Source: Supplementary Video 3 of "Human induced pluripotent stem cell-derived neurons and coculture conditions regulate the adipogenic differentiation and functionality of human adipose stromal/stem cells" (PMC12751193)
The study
The authors culture human adipose stromal/stem cells (ASCs, from subcutaneous fat of donors) and human iPSC-derived cortical neurons, alone or together, in a 3D fibrin-collagen 1 hydrogel in a microfluidic chip, in a medium that mixes adipogenic and neural maturation media, and examine fat-cell differentiation and cell function.

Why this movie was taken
It is the ASC monoculture example from the calcium imaging; no neurons are present. Live cells were loaded with a green calcium dye (Fluo-4 AM or Fluo-8 AM; which one is not stated for this movie), which is brighter when calcium rises. Widefield fluorescence at 37 °C. One small image panel sits on a black background. Imaging was done on day 7 or 22 of culture; the day and donor of this movie are not stated. Recordings lasted up to 3 min at minimal intervals; the frame interval and playback speed are not given. No clock or scale bar is visible in the first and last frames.

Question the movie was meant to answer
Does the calcium signal in ASCs cultured alone change over time, and if so, in which cells and with what time course?

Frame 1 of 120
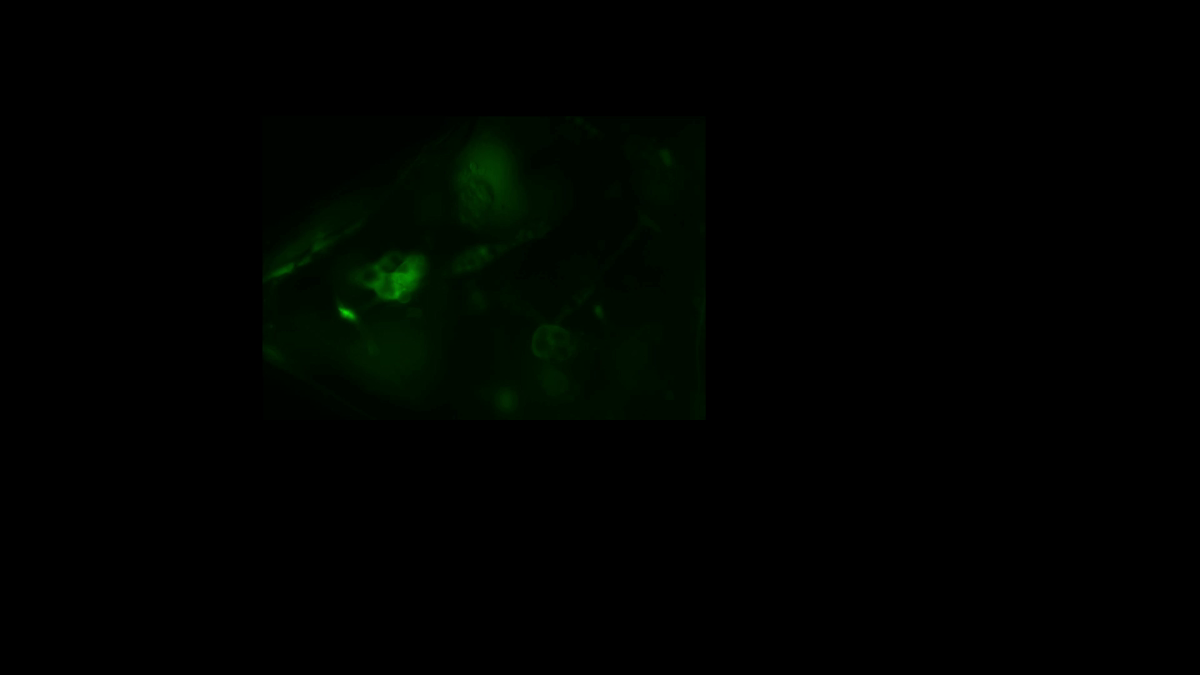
Human adipose stromal cells are growing here without neurons in a fibrin-collagen gel, in a medium that pushes them toward becoming fat cells. As such cells differentiate, they store triglyceride in droplets that crowd the cytoplasm into thin strands and a rim. The water-soluble calcium dye is trapped in that cytoplasm and excluded from fat. In other work, ASCs show spontaneous calcium oscillations: IP3 receptors release calcium from the ER, entry across the plasma membrane refills the stores, and SERCA and plasma-membrane pumps restore the low resting level, typically over seconds to minutes. The recording tests whether such signals arise in ASCs alone, without neuronal input.

At the start the population is mixed. The brightest large cell, or tight cluster, has round dark compartments set in dye-filled cytoplasm, and a dimmer rounded cell shows a thin rim around similar voids; both are probably lipid-laden, though no lipid stain confirms it. Slender cells and faint processes extend between them, consistent with less differentiated stromal cells, and a small spindle-shaped body beside the bright cell is the most intense. This brightness could mean high calcium, but dye loading, cell thickness and focus in the 3D gel also set it, so only changes over time within a cell can reveal signalling.

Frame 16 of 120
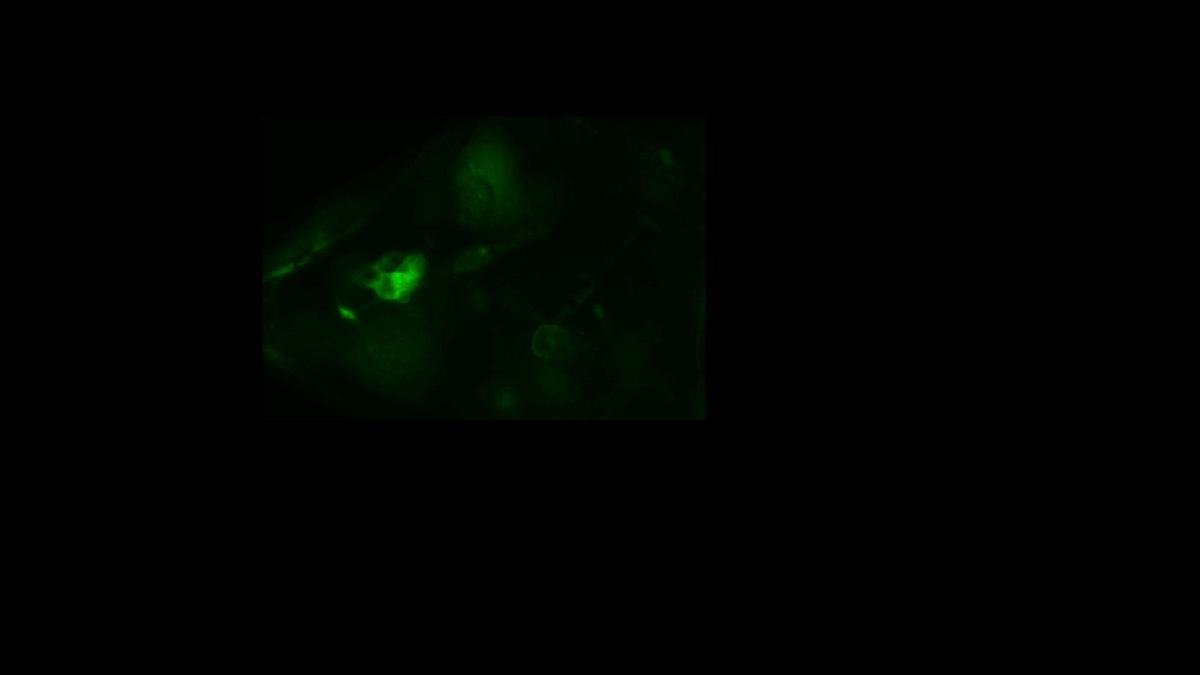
Calcium is probably changing in individual stromal cells independently, with no neurons to drive it. In the dense, void-poor side of the bright cell or cluster, the dye signal climbs by roughly 40%, reaches its maximum at about frame 13 and has already begun to fall by frame 16, so supply outpaced the pumps only briefly. The cytoplasm at the lower edge also brightens and is still gaining as the dense side turns over, while the void-rich side gains least. The small spindle-shaped body beside the cluster fades throughout, losing about a fifth of its signal. Opposite trends in neighbours cannot both come from a lamp drift or uniform bleaching. The rise fits release from the ER or entry across the membrane. The spindle's fall could be calcium being cleared after an earlier rise, but local bleaching or a slight focus shift could also dim such a thin, bright cell.

Late in the interval, a broad out-of-focus cell or cell group below them also brightens slightly, perhaps the start of another calcium rise. The rimmed, probably lipid-laden cell and most other cells stay steady, so there is no sign of a synchronised response across the population.

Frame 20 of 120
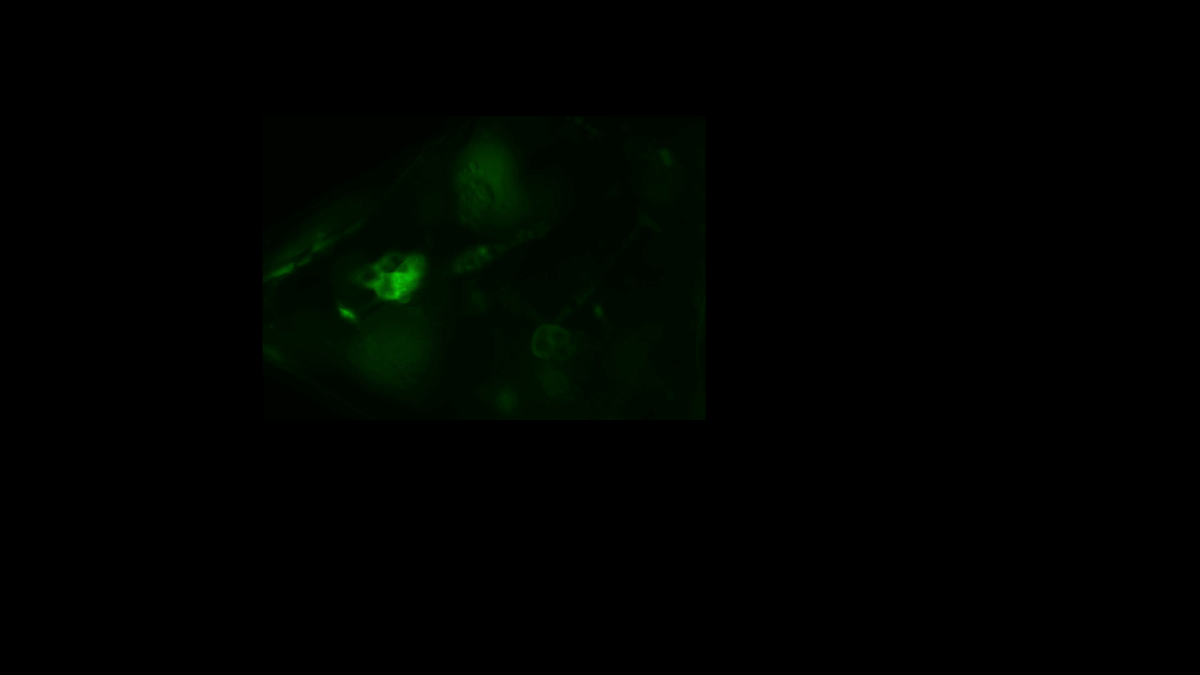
The calcium rise suspected in the broad, out-of-focus cell or group below the bright cluster now looks real. Its dye signal keeps climbing, by about a fifth at its centre, and is diffuse across the whole body, with no visible wavefront. The cluster's total signal is falling slightly, so its scattered light cannot explain the gain. Neighbouring outlines stay equally sharp, which argues against a focus shift. A gradual, sustained rise suggests ER release or membrane entry modestly exceeding pump removal, rather than a brief spike, although blur through the gel would hide any local start site or wave.

The bright cluster looks nearly level only because its parts now move in opposite directions. Its dense side loses about a tenth of its signal, as expected if pumps have overtaken supply there, while the lower edge and the strands around the probable lipid compartments still creep upward. The elongated, granular cell on its other side may brighten slightly in its brightest patch, too little to call a response yet. The rimmed cell and the distant stromal cells stay steady, so activity remains confined to individual cells or small groups.

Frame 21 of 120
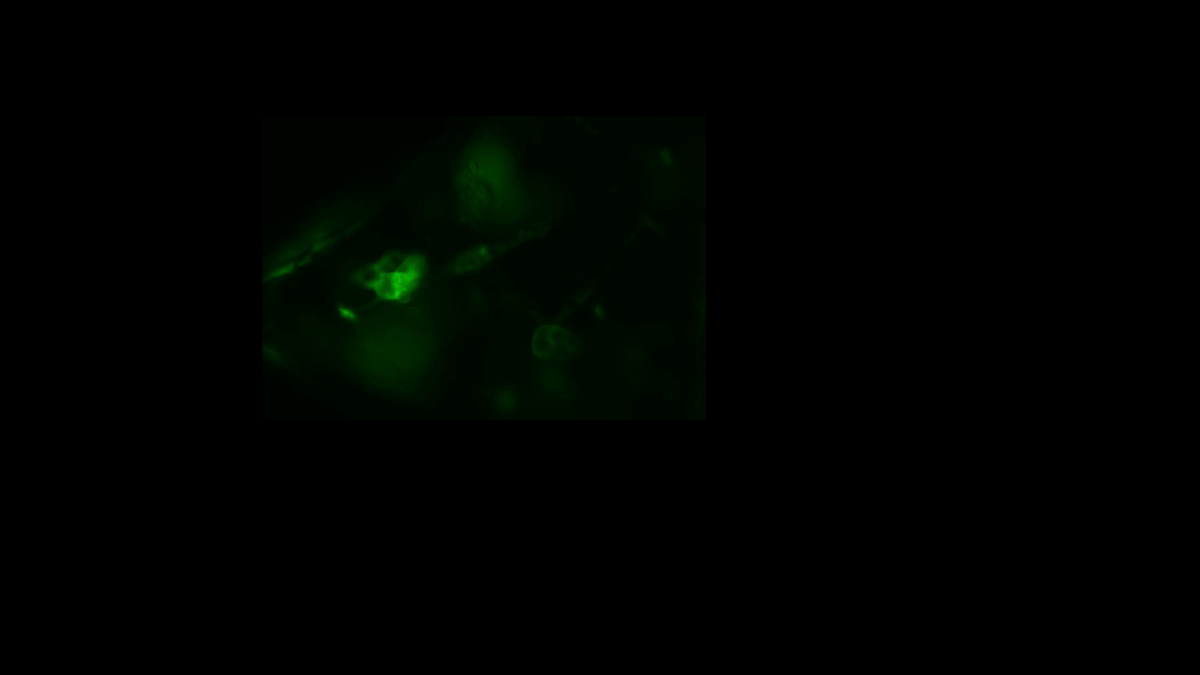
The stromal cells' calcium shows no clear new event over this single frame step. In the large bright cluster, the dense side stays in slow decline while the dye-filled strands around the dark, probably lipid-filled compartments hold or gain slightly, so its parts still handle calcium differently. The broad, out-of-focus cell or group below it stays raised and may be brighter, consistent with its slow rise continuing rather than a brief spike already being cleared.

The elongated, granular cell looks slightly fuller, and its tapered end toward the bright cluster is easier to see. This could be the start of a calcium rise there, but fine texture and faint haze shift across the whole field in the same step, as video re-encoding would cause, so it needs a sustained climb to count. The small spindle-shaped body and the rimmed cell show no clear change, and nothing suggests that calcium is spreading from cell to cell.

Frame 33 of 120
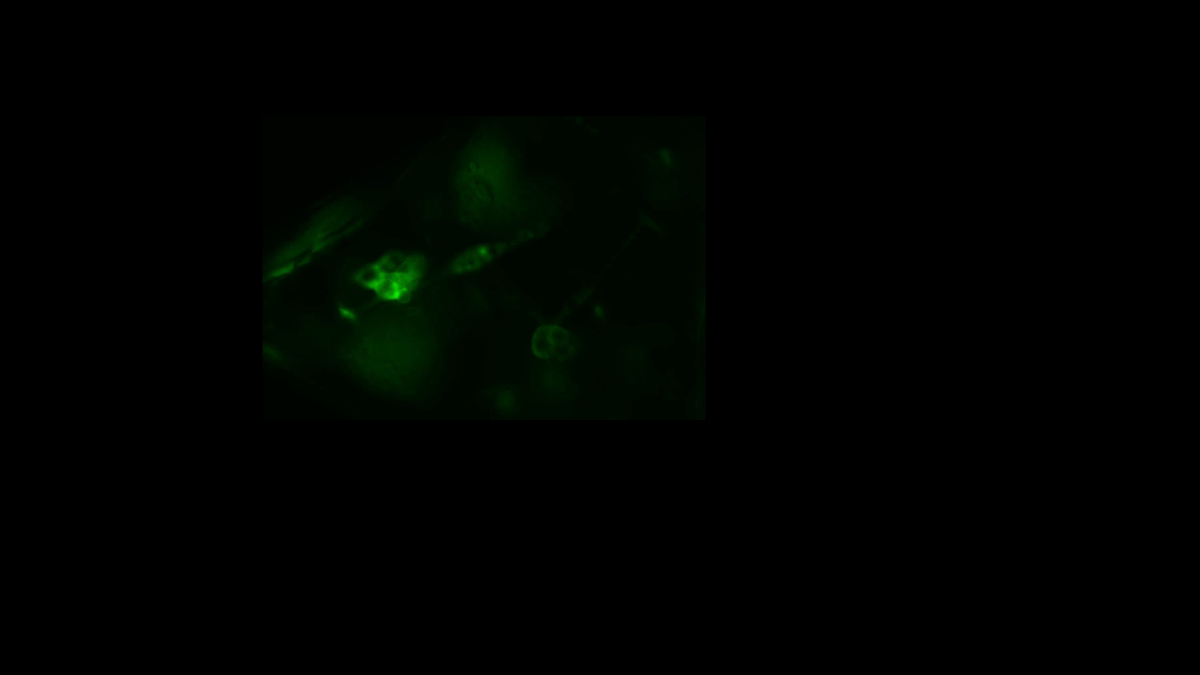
Calcium is probably falling in the cluster's dense side and rising in the rest of it. The dye signal in the dense side drops by about a quarter, step by step, while the lower edge climbs and the strands around the probable lipid compartments on the opposite side gain about as much. The lower edge reaches its maximum near the end of this interval, well after the dense side did, and the void-rich side is still climbing. These opposite trends, meeting along sharp boundaries, favour adjoining cells, or separate compartments of one cell, that regulate calcium on their own schedule. A small focus or shape change could contribute, but cannot easily lift one part and lower its neighbour.

The elongated, granular cell now shows a sustained climb. Its cytoplasm brightens gradually, outlining small dark spots that may be lipid droplets, which suggests a slow calcium rise. A broad blurred cell beside the slender cells at the far side of the cluster also brightens, and the slender cells with it, though its scattered light may explain part of theirs. The broad group below the cluster levels off at its raised value. The rimmed cell gains slightly in its internal strands late on. The large blurred body near the elongated cell's far end dims, through clearance or bleaching. Several cells are thus active on staggered schedules, with no visible wave linking them.

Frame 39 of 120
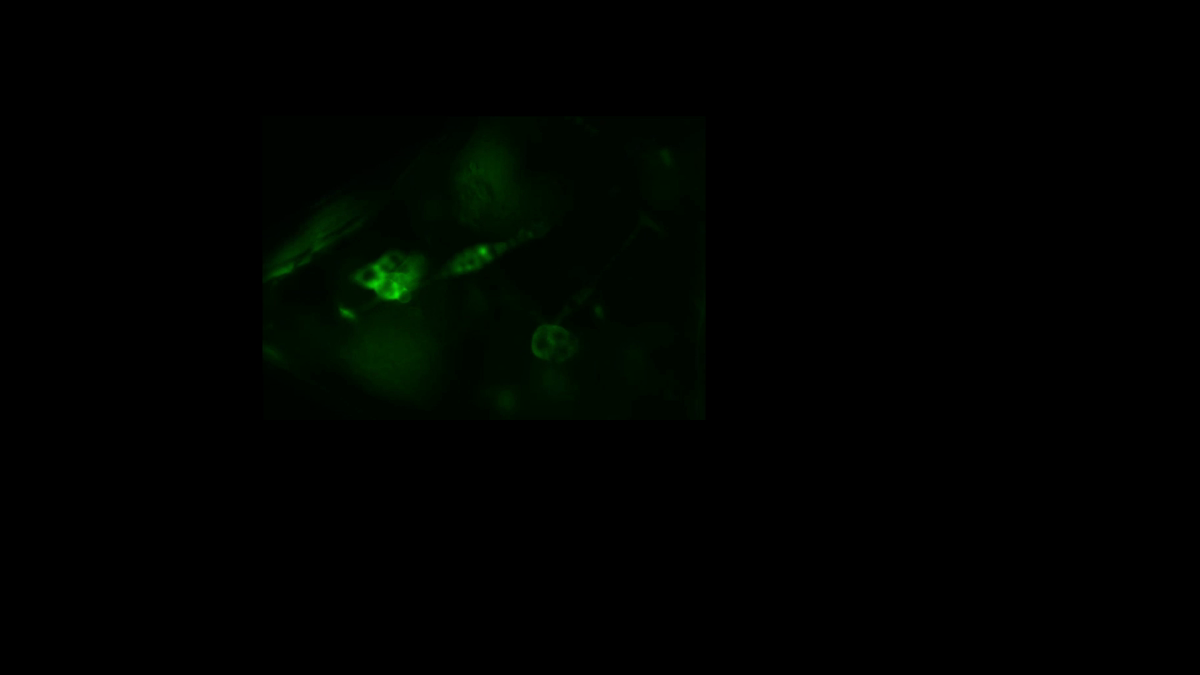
The elongated, granular cell is raising its calcium steeply, and the void-rich side of the neighbouring cluster is doing the same while the dense side keeps clearing it. In the elongated cell, dye signal builds along the whole body, by about a third in six frames, and into the tapered end facing the cluster. Its dark spots stay in place as the cytoplasm around them brightens, which fits rising calcium better than movement or refocusing. The brightest patch, near the far end, climbs in step with the rest of the body, so it may be thicker or ER-rich cytoplasm rather than the start site. No front travels along the body. The climb suggests release or entry exceeding pump removal.

In the cluster, the strands around the probable lipid compartments brighten by about a sixth, the lower edge holds, and the dense side dims further, supporting separate control in its parts. The void-rich side and the elongated cell rise together, but nothing visibly crosses between them, so coincidence is possible. The rimmed cell, probably also lipid-laden, is now rising too, by about a fifth in its rim and internal strands. The broad blurred cell beside the slender cells gains a little more, while the broad group below the cluster has passed its maximum and begins to ease.

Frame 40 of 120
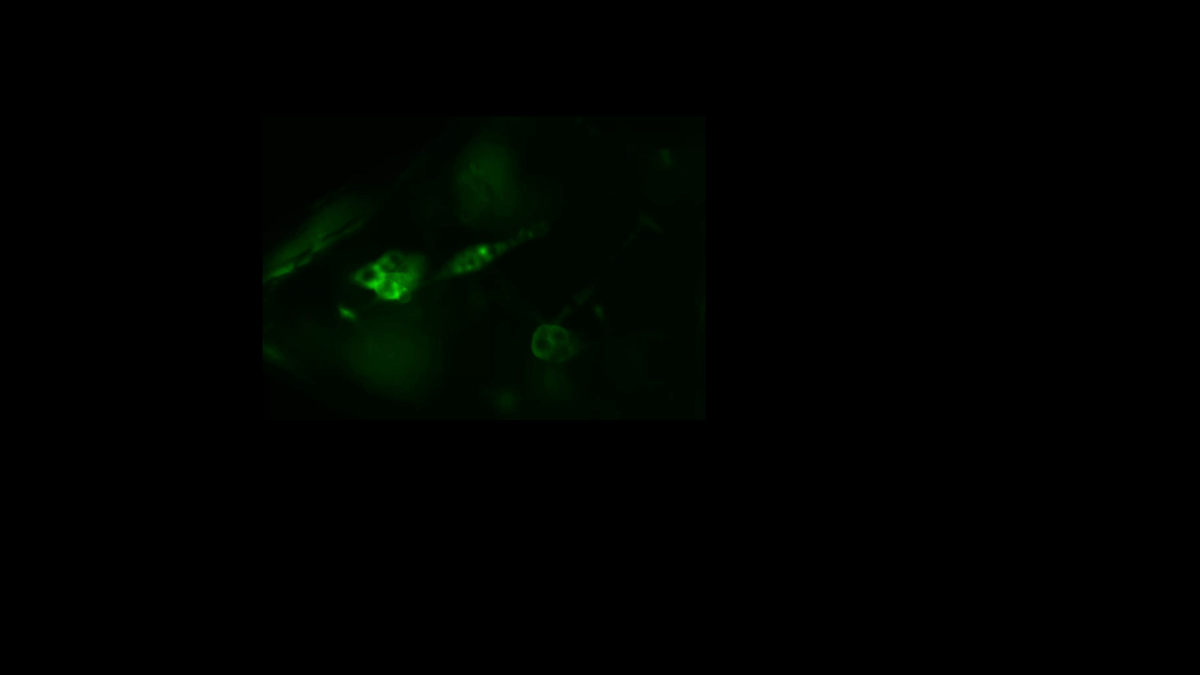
The stromal cells' calcium shows no clear new event over this single step. The elongated, granular cell keeps its raised dye signal, with the bright patch and dark spots in place, so the calcium it has gained is not being cleared abruptly. Its tapered end toward the cluster looks a little fuller, but no more than the fine texture shift that appears across the whole field at once, probably from video re-encoding.

In the cluster, the dense side stays dimmer than the strands around the probable lipid compartments, and the boundary between them persists, so the two parts still hold different levels. The rimmed cell keeps the signal it has been gaining in its rim and internal strands; one step adds nothing firm about its rise. The broad blurred group below looks lower, in the direction of its easing, but diffuse areas are the ones most altered by re-encoding. Activity still looks slow and local, with no abrupt spike or spread between cells.

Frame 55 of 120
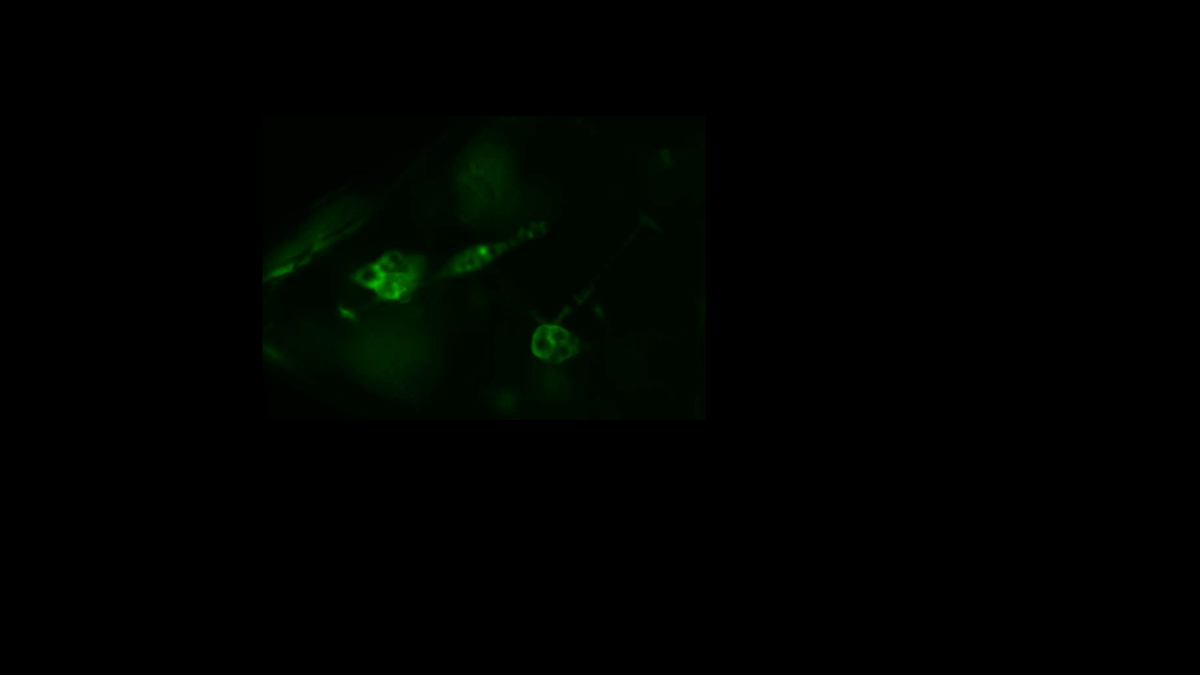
The rimmed, probably lipid-laden cell is raising its calcium strongly: by frame 55 its dye signal is about twice its starting level, in the thin rim and in the strands between dark compartments whose positions hold. The stumps of the processes leaving its top brighten about ten frames after the body, and the first beads beyond them only at the end, as expected if calcium release is moving outward from the body. The small cell beside it does not brighten, which argues against a field-wide change. If the voids are fat, a lipid-filled cell can still raise calcium without neurons.

The elongated cell reaches its maximum near frame 46 and then eases. The beaded stretch beyond its far end rises several frames after the body and tops out near frame 53, so it is either a process that calcium reaches late or another cell; a small focus shift could add to its sharper look. The cluster's void-rich side peaks at almost the same time as the elongated cell and then falls, and its lower edge dims. The broad blurred group and the blurred cell beside the slender cells fade, so clearance probably now exceeds supply there. The end segment of the slender cells starts to brighten in the last frames.

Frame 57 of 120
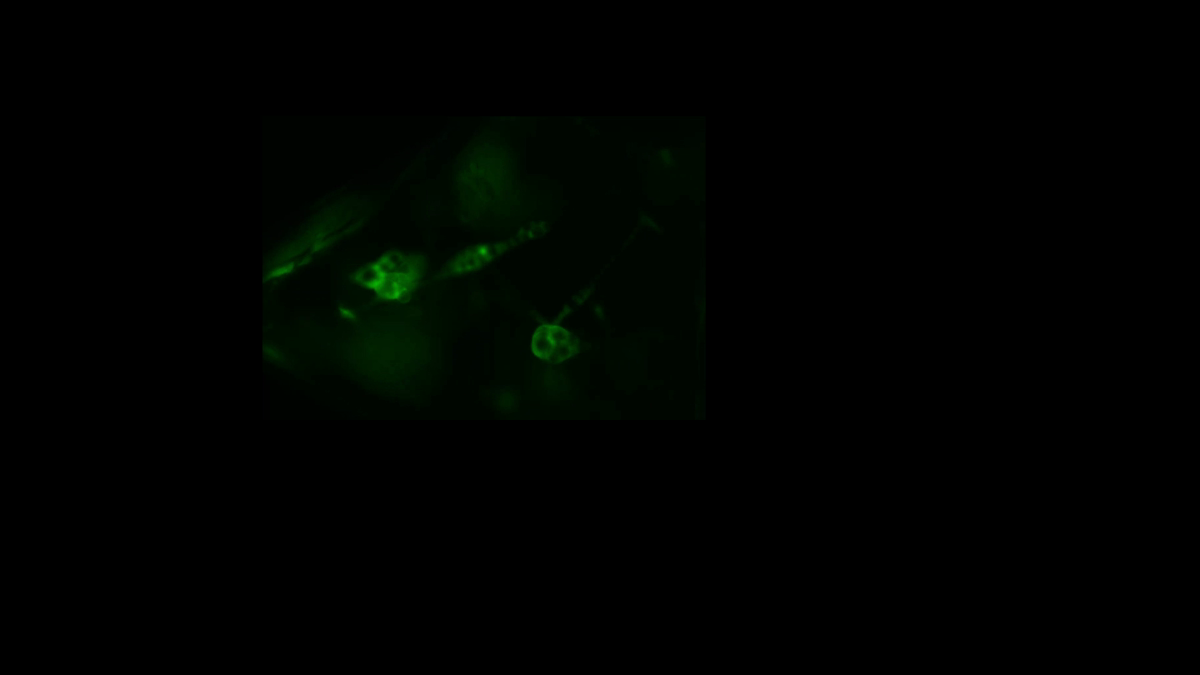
The stromal cells continue the slow changes already under way, with no new event over these two frame steps. The rimmed, probably lipid-laden cell has stopped climbing: the dye signal in its rim and in the strands between its dark compartments holds steady, so calcium supply and removal are close to balance in the body. Its processes have not reached that point. The stump at the body and the beads beyond it each gain about a tenth, so calcium is probably still rising there while the body is level.

The elongated cell, the cluster's strands and its lower edge each lose a few per cent, at the same pace as before, which fits pumps continuing to exceed supply. The end segment of the slender cells beyond the cluster gains slightly. The broad blurred group below shows no further clear loss. Neighbouring cells still hold different calcium levels, with no sign of synchrony.

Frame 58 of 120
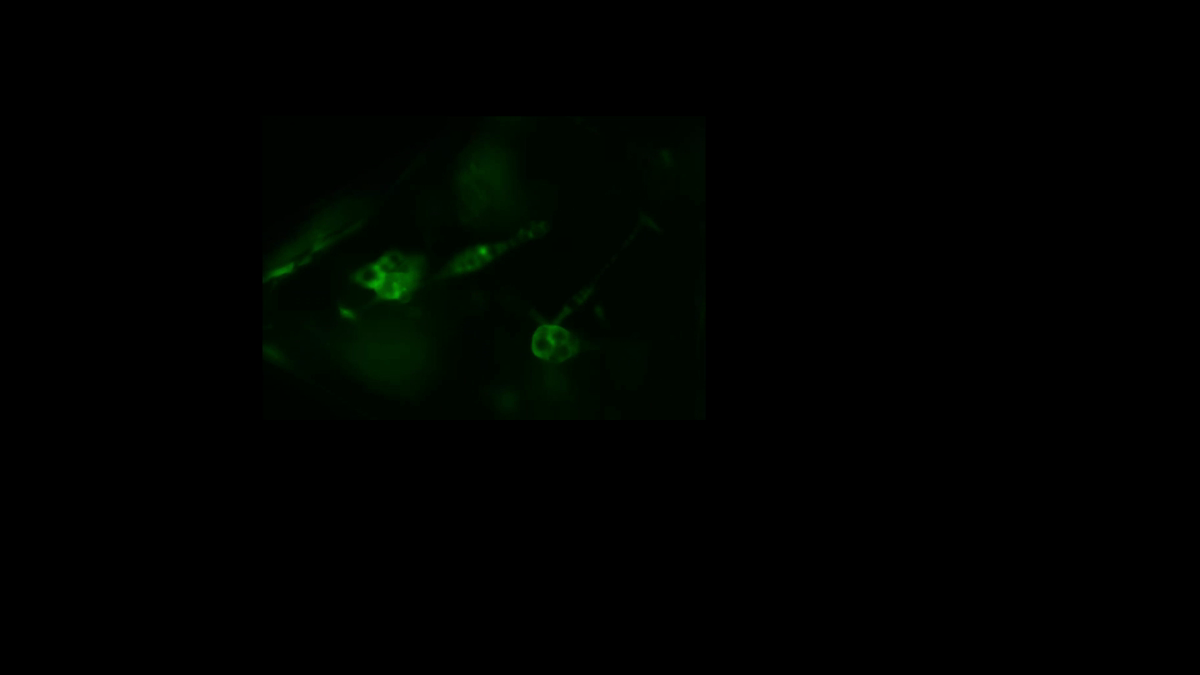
The stromal cells' calcium shows no clear new event over this single step. The rimmed, probably lipid-laden cell keeps its raised dye signal in the rim and internal strands, so whatever ER release or membrane entry lifted its calcium has not been abruptly overtaken by the pumps. The beads nearest it are marginally brighter, in line with their rise so far. The cluster also keeps its uneven levels, with the boundary between its parts intact, and the elongated cell continues to ease.

Faint links are a little easier to follow: a strand between the cluster and the small spindle-shaped body, and the thin thread running from the beads toward a distant slender cell. Because fine texture shifts across the whole field in this step, probably from video re-encoding, this is not evidence of calcium entering them. If the strand is real, the spindle-shaped body could be part of a process from the cluster rather than a separate cell, which would make their early opposite trends weaker evidence for independent cells.

